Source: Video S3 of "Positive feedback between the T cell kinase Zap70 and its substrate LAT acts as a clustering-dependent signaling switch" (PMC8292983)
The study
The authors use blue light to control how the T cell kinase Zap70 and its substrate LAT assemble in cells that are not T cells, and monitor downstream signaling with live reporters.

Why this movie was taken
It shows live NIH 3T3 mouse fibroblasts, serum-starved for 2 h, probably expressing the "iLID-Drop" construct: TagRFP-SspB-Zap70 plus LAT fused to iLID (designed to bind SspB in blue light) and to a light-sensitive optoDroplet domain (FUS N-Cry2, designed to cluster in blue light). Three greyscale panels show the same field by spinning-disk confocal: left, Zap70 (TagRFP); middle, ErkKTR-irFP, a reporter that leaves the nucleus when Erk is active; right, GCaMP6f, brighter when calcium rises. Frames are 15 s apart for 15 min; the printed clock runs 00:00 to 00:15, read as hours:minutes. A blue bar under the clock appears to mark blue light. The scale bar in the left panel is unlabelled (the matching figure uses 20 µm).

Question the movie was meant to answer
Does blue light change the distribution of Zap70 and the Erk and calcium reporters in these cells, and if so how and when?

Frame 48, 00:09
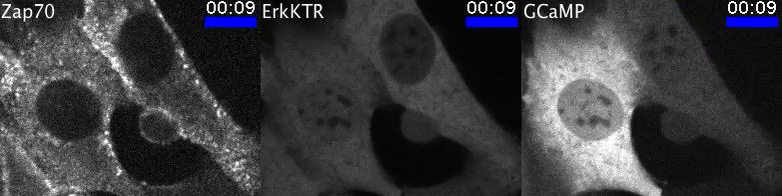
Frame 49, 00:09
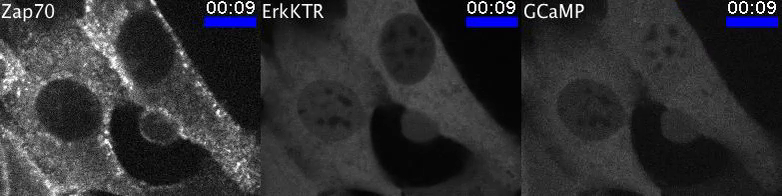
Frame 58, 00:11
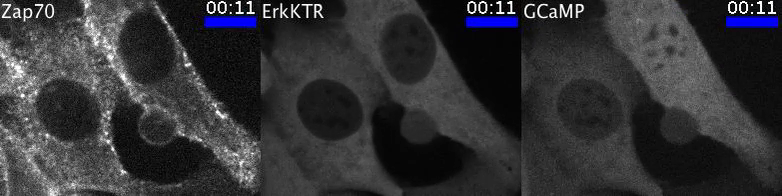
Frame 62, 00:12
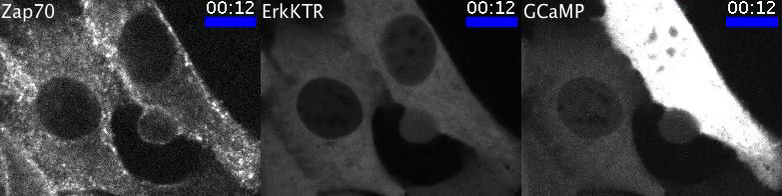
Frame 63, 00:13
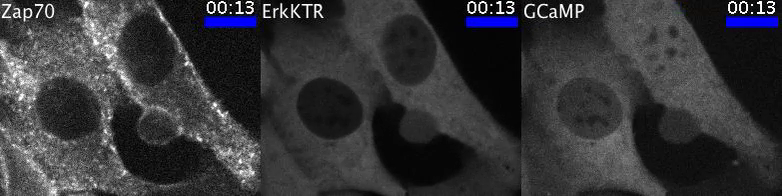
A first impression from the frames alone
Calcium releases repeatedly start in a thin process crowded with Zap70 dots. Frames: GCaMP rises first in the process, with the cell body dimmer, between 00:07 and 00:08, just before the full release at 00:14, and again in the last frame. The process also stays slightly raised during the deep trough at 00:06, and a spot near its tip lingers after the 00:14 release. The process is densely dotted with Zap70. Inference: membrane PLCγ1 feeding a small cytosolic volume could bring IP3 to threshold there first, making cell shape set the pacemaker site. A wave from beyond the field or local ER enrichment also fits.

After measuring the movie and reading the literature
Some calcium surges begin in a thin cell arm
In one light-stimulated fibroblast, 2 of 12 calcium surges, plus an unfinished rise in the last frame, were caught while strongest in the same narrow arm; the other ten surges gave no clear evidence for that site, and why it fired first there was not tested.

The tests that would decide the mechanism (faster imaging, local light, the whole cell in view, maps of ER, IP3 and thickness) cannot be run on this movie. What can be tested is whether the thin lower-right process brightens first.

It sometimes does. The upper fibroblast fires 12 calcium releases under blue light, and in 2 of 12 a frame caught the process clearly ahead. At frame 66 the process stood at 2.4-3.0 times its quiet level and the upper body at about 1.2; the cell released 15 s later. At frame 41 the process peaked at 2.6-3.0 against 1.15-1.3 mid-cell, before the release at frame 42. The last frame, 71, shows a third rise of 2.0-2.2 in the process, with no frame to follow. The irFP channel changed by at most 13% there, so thickness does not explain a two- to threefold signal.

The other ten releases do not show it. Four began on the previous decay, two had no caught onset, one was ambiguous because the process was still recovering, two had uniform faint precursors, and the first had a near-noise rise in the upper body with no process lead. At frame 41 the opposite end was raised too, highest at the field edge. Frame 57 was body-biased and frame 51 process-biased. The lingering at frames 37, 40 and 68 may be slow recovery rather than initiation.

The Zap70 link is weak. Process puncta rose up to about threefold, but late, and cell margins elsewhere were as punctate or more so, although one margin is shared with a neighbour. In Video S5, without designed droplets, 1 of 3 cells had repeated end-biased rises, at an end that leaves the field and with some rise on its flank too. In iLID-Only cells I saw no release.

I favour ordinary local initiation at more than one site. Entry from outside the field is disfavoured for the process in frame 41, whose peak lies inside the field, but fits frame 71, could fit frame 66, and fits the top end in frame 41. Cell shape as pacemaker is untested.

The text passages I read and Figures 1-3 and S3 give spikes, snapshots and per-cell averages, not origins; Figures 4-7, S1, S2 and S4-S6 were not viewed. The nearest paper opened, PMC12632280, drives PLC-gamma1 with focal light in fibroblasts and reports calcium as a cell mean. What is left is one cell, two releases and one unfinished rise: a small new case of a known kind.

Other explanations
1. Shape sets the site (membrane PLCgamma feeding a small volume; the reader's idea), about 12%. For: same thin process in frames 41, 66, 71. Against: only 2 of 12 releases; no process lead at the first; opposite end also raised at frame 41. Shape was neither varied nor measured.
2. Wave entering from outside the field, about 20%. For: the cell leaves the field; frame 71 is nearly flat out to the edge (1.8-2.4x), frame 66 almost so (3.0-3.5x); the top-end rise in frame 41 is highest at the edge row. Against: in frames 41 and 68 the process peak is inside the field (x 236-247) and falls towards the edge. A neighbour beyond the right edge was not visible and is untested.
3. Zap70 puncta set the site, about 5%. For: process puncta rose up to about threefold while a body region fell (9.7 to 6.3), as process-first rises appeared. Against: equally or more punctate margins; the region sampled nearest them (midL) was only 1.3, 1.2 and 1.0x in frames 41, 66 and 71; end-biased rises in Video S5 without designed droplets.
4. Artefact or slow clearance mistaken for initiation, about 3% for frames 41, 66 and 71 together, though frame 41 alone follows a process that had not fully recovered at frame 40. Against: frames 65 and 70 were at baseline in the process (about 1.0); a spinning disk does not skew a frame 2-3-fold. Clearance is the likely reading of frames 37, 40 and 68.

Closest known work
Nearest paper opened: PMC12632280 (passages), OptoPLC-gamma1 in fibroblasts. Same: light-driven PLC-gamma1 signalling and calcium rise in fibroblast-derived cells. Differs: PLC-gamma1 itself is recruited, light is focal, and calcium is a mean per cell, not an origin map. Left as new: two releases and one unfinished rise led by one process under LAT/Zap70 light control.
Seen as abstracts only: PMC5702060 (calcium puffs at immobile sites in HEK cells), PMC7253181 and PMC4288706 (puffs building to global signals), PMC3796547 (whether geometry explains calcium compartments in neurons). From memory, NOT verified: work in neuroblastoma cells where morphology focuses IP3 in the neurite; my guess PMC2169350 was not in the open collection. If recalled rightly it anticipates the reader's mechanism.

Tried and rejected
Axis profile crossing the nucleus was replaced by cytosolic regions. The 1.4-1.5x tip plateau in frames 43-50 was set aside as a moving-baseline effect; against nearby quiet frames it is 1.1-1.2x. Entry from the lower neighbour: that cell was at baseline (40) in frames 66 and 71, so it did not drive those two; other neighbours untested. Scan skew rejected from Methods. An earlier draft took the left margin as never leading and the first release as body-first; both were too strong and are narrowed here. Ten searches; geometry-specific ones found little.

